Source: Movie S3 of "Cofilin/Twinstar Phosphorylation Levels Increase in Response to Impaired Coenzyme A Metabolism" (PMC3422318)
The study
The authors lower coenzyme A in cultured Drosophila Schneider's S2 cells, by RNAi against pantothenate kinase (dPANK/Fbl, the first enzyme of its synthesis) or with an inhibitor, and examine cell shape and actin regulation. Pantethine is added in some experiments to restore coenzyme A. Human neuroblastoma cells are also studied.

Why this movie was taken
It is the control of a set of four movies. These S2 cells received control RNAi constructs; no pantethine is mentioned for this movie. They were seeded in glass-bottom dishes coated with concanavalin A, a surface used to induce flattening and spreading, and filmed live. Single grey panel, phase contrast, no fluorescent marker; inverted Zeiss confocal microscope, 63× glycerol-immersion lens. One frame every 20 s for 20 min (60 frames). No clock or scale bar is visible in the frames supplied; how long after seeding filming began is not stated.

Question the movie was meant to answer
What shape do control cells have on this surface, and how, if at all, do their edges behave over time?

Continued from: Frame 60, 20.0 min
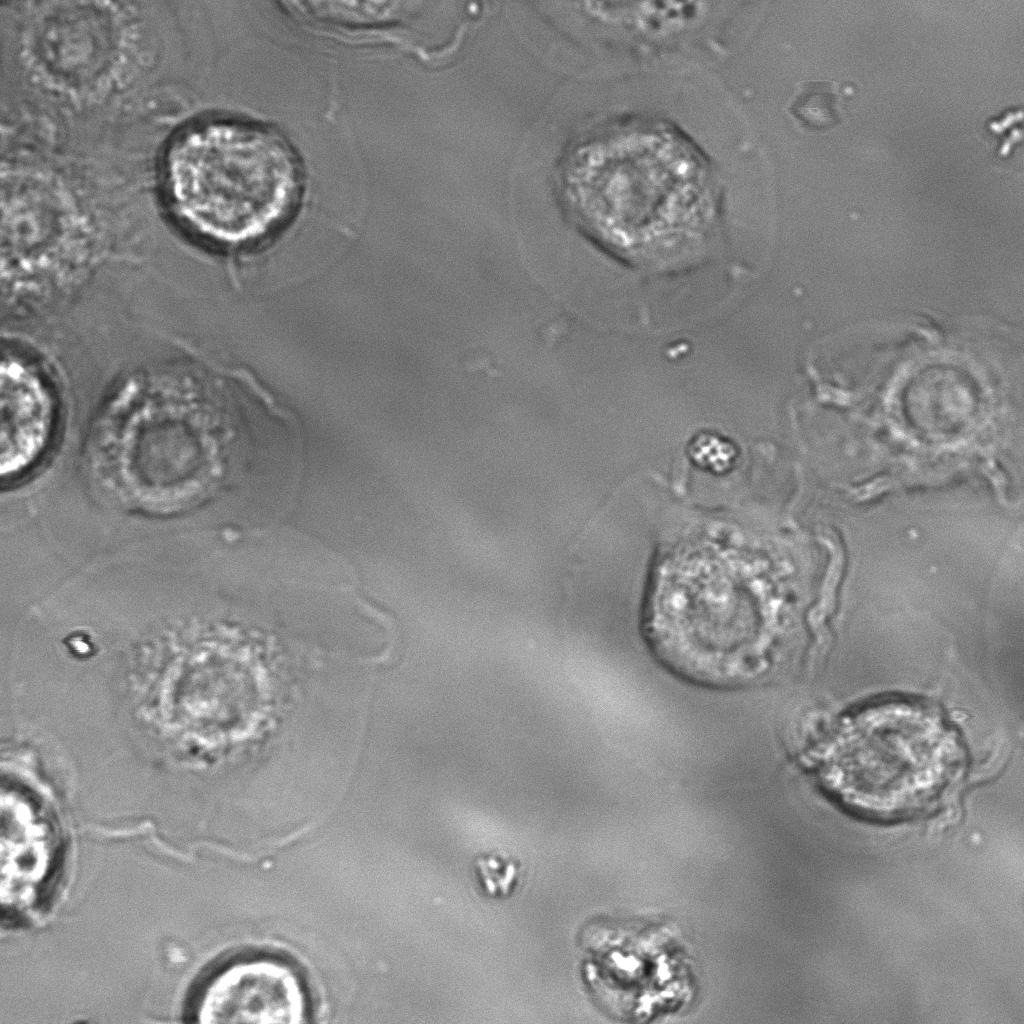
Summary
Control S2 cells hold a spread shape by continually renewing their rims. A thin, nearly organelle-free lamella grips concanavalin A around a central nucleus and organelle zone. Probably, branched actin assembles at the edge and flows inward; where the rim loses grip it lifts into a fold, which is carried in or dismantled while new lamella spreads outside. Some folds instead curl into rings that end as dark, probably fluid-filled vacuoles.

Many cells were already flat at 0.0 min, and ruffling was evident by 1.4 min. From 4.4 to 6.1 min folds appeared successively along rims, and by 7.5 min flattened margins were refolding. In the large disc, folds converged and shrank without passing through each other at 9.2–10.8 min, while another travelled along its lower margin; a notch almost reached the organelles at 13.9 min but was largely refilled by 14.2 min. A centre-right cup contracted to a vacuole by 15.6 min. A wave climbed the disc's open flank from about 17 min and cleared by 20.0 min, while its lower margin refired. Pointed organelle zones became rounder within minutes, and nuclei barely moved. Some thicker cells spread less.

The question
Control cells on this surface are mostly flat and rounded, with a central organelle zone inside a broad thin lamella, and their edges are dynamic: they ruffle, fold inward and re-spread within a minute or so without lasting retraction. The movie answers this clearly for the well-spread cells. Shape shows best at 0.0 and 20.0 min; edge behaviour shows at 6.1 min (sinuous ridge in the upper-middle cell), 10.8 and 15.9 min (folds in the large disc) and 20.0 min (refolding margin). It answers only partly for the population, because several cells stay thick and some are cut off by the field. Actin's role is inferred, and any effect of coenzyme A needs the companion movies.

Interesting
First, folds travel around rims and margins refire. On the disc's lower margin they ran toward the thick neighbour at about 2–4, 5.4–7 and 8.8–11 min, rose almost at once at 13.6–13.9 min, then ran toward the open flank from 16.3 min, recurring every two to four minutes. Lateral waves are known in many spreading cells and have been modelled as an excitable actin network with a refractory period (PMC3914813). Travel is fairly certain; excitability is moderately likely, and mutual extinction rests on one convergence (9.2–10.8 min). Kymographs around the rim with labelled actin and SCAR, then SCAR or Arp2/3 depletion, would test it.

Second, folds became dark vacuoles in several cells: the upper-middle cell (1.7–2.4 and 9.5–10.5 min), the far-right cell (11.5–12.2 min, lasting over five minutes) and, most clearly, the centre-right cell (13.6–15.6 min). Others failed, such as the upper-middle cell's cup at 12.2 min and the disc's loop at 15.6 min. Ruffling probably drives frequent macropinocytosis; confidence is moderate. Fluorescent dextran and a membrane marker would show sealing and uptake.

Third, organelle zones become pointed and then rounder inside lamellae that stay spread (upper-middle cell, 10.8 and 15.9–16.6 min). Transient contractile tension may act on the cell centre separately from the rim; confidence is moderate. Labelled myosin II, laser cutting of the process, or Rho kinase inhibition would test it.

